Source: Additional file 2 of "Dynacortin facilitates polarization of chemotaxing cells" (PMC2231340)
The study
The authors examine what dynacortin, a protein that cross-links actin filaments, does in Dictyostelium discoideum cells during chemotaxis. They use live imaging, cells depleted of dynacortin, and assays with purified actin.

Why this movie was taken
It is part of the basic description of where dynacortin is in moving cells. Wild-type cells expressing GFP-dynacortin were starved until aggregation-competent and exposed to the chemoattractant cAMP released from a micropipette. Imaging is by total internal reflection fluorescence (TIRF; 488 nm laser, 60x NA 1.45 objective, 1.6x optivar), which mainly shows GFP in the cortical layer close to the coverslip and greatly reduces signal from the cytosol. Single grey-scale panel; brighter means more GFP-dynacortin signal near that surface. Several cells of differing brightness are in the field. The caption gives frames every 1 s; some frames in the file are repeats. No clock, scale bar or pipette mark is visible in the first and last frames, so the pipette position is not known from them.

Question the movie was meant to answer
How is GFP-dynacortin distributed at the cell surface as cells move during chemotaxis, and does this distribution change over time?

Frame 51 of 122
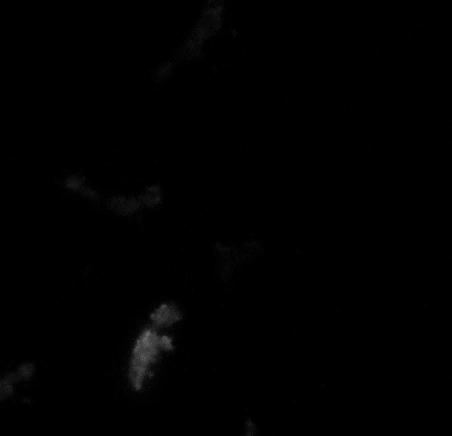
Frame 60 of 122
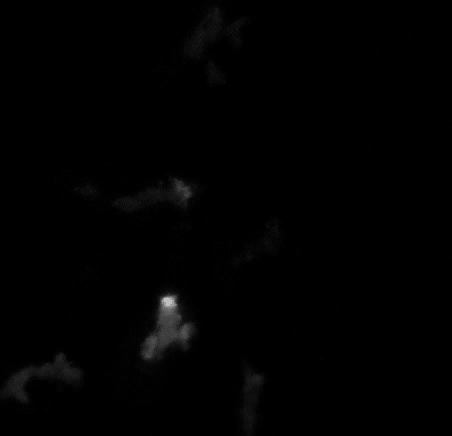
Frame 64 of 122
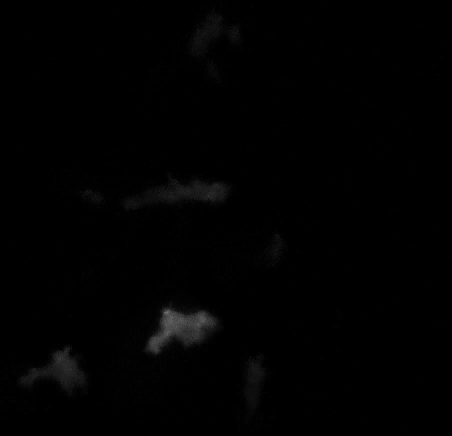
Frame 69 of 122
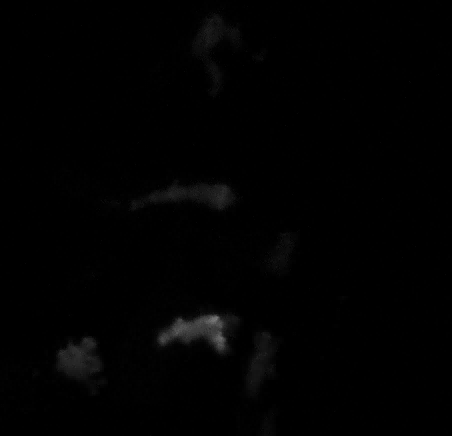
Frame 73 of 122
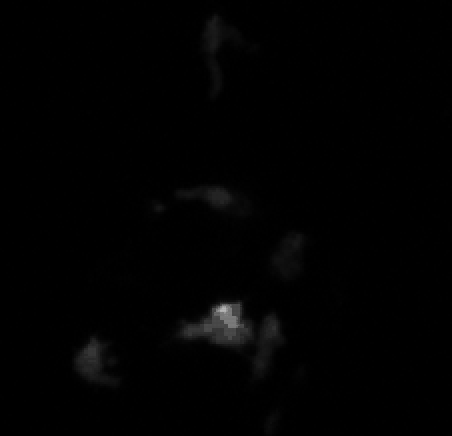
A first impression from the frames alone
Dense dynacortin cap disperses within about one frame, just before the cell abandons that front. In the frames, the densest cap of the early movie fills the tip at frame 60. It is largely gone at 61 while the tip footprint is still there, and signal then rises in the flank lobe that becomes the new front. Because the signal falls before the footprint shrinks, cross-linker loss could precede front collapse. Inference: a densely cross-linked tip network may be a terminal, stalled state that is released all at once, so enrichment would predict abandonment of a front as well as growth. Rapid actin turnover in such fronts is established. Lifting of the tip by tens of nanometres would give the same TIRF change.

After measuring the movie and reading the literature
Bright front patch fades as cell turns
In one crawling amoeba a bright patch of an actin-linking protein at the front faded within one movie frame around the time the cell switched to a side front, but the new front was already growing and the movie is too slow to show that losing the protein came first.

What cannot be tested comes first: there is one channel, no membrane or actin marker, and the frames are too slow to order the steps. The claim concerns one event in one cell.

The event is real. A compact cap of GFP-dynacortin builds at the tip and spikes at frame 60 at 3.6 times the cell median, the strongest ratio of frames 4-72. At 61 its peak is back to the frame 59 value, 129. Whole-cell sum and a dim neighbour are steady, so a global light step is not the cause; codec plateaus leave the height uncertain.

The proposed order is not shown. From 60 to 61 tip area falls 22% and signal 33%, together. Against my reading, 61 is no smaller than 59, so some of frame 60's area may be glow; but the signal too is only back to its earlier level. The collapse itself, 61 to 64, takes area and signal down together. And the flank lobe did not wait for release: it enlarges from 57 and more than doubles while the cap peaks.

Other caps give mixed evidence. Fading caps were retracted more often than others, 11 of 21 against 26 of 147. Over all 21 fades, 12 kept at least 90% of their footprint in the step of the fade; among the 11 later abandoned, 2 did. In file 3 sampled every fifth frame, 4 of 6 fading caps were retracted, 1 of the 4 fading first. These events cluster, and lifting or retraction would itself dim a cap. At full rate in file 3, 3 of 4 regions lost density and footprint together, and the fourth kept its footprint long after. Enrichment does not predict later edge loss, although the few strongest main-movie caps, mostly in blurred frames, lean that way. In the same cell the frame 36 cap faded, was rebuilt by 40, and the front was kept.

My explanation is an ordinary pseudopod switch, with possible lifting of the tip as the cell blurs. That the patch is actin-rich is inference.

The source paper states that dynacortin redistributes to the leading edge when cells turn and Figure 1C-D shows a similarly bright static front, without a time course. Opened papers describe seconds-scale basal actin foci, some from aborted pseudopods, actin recovery within seconds, loss of old cortical filamin and pseudopods competing for actin. What is left as new is the trace of one dynacortin cap: low interest.

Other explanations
1. Tip lifting out of the TIRF field. For: single channel; cell blurs over these frames (sharpness 0.451, 0.392, 0.371 at 59, 60, 61); residual spot at 63. Against: the fall is confined mostly to the cap. About 40% as a contributing part (overlaps with the main explanation); not excluded.
2. Thickness, ruffle or macropinocytic material rather than dense network. For: compact one-frame spot; dynacortin marks macropinocytic crowns (source text). Against: no ring or vesicle seen. About 15%.
3. Compression artefact alone. For: plateau values. Against: rise over 57-59 and return at 61 in non-blocky frames. About 5%.
4. Stalled, highly cross-linked tip released at once, with loss causing collapse. For: spike ends one step before the main collapse; fading caps are retracted more often; 3 of 15 faded first. Against: lobe already growing, cap at 36 lost and rebuilt without abandonment, enrichment not predictive, 0 of 4 at full rate. About 7%.

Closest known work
Nearest: PMC2231340 (source, opened): same protein and cells; redistribution to the leading edge on turning stated. Left as new: only the frame-by-frame trace of one cap.
PMC4758609 (opened, passages): basal actin foci in Dictyostelium cycle with about 9-10 s period, the ABP120 actin-binding domain peaks with LimE, coronin lags >2 s, foci often come from aborted pseudopods. Same: seconds-scale patch at the basal edge. Differs: not dynacortin.
PMC2275727 (opened, passages): old filamin boundary disappears as a new protrusion matures; alpha-actinin fills new protrusions. Differs: other cross-linkers, not front abandonment.
PMC2851664 (opened, passages): half-maximal actin recovery within 4 s in substrate waves; coronin marks disassembly.
PMC12088397 (opened, passages): model of pseudopods competing for a finite actin pool, one winner. Differs: no cross-linker.
PMC7425996, PMC7725310 (opened, passages): pseudopod lifetime (wild-type Scar 16 s) and size-dependent stop; the passages read do not report cross-linker loss before retraction.

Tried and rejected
Boundary correlation of enrichment with later edge position: none in main, weakly positive in file 3; from about frame 73 the main mask merges touching cells, and file 3 has many static projections. Cap-event outcomes: an association (p=0.001) not taken at face value because rows repeat and cluster and dimming itself shrinks a thresholded footprint. File 3 regions were chosen after seeing fading events; the fourth lost density at 96 but kept its footprint to 127. Repeats, compression and illumination as full artefacts: rejected. Interval estimate is indirect. File 1 viewed only.

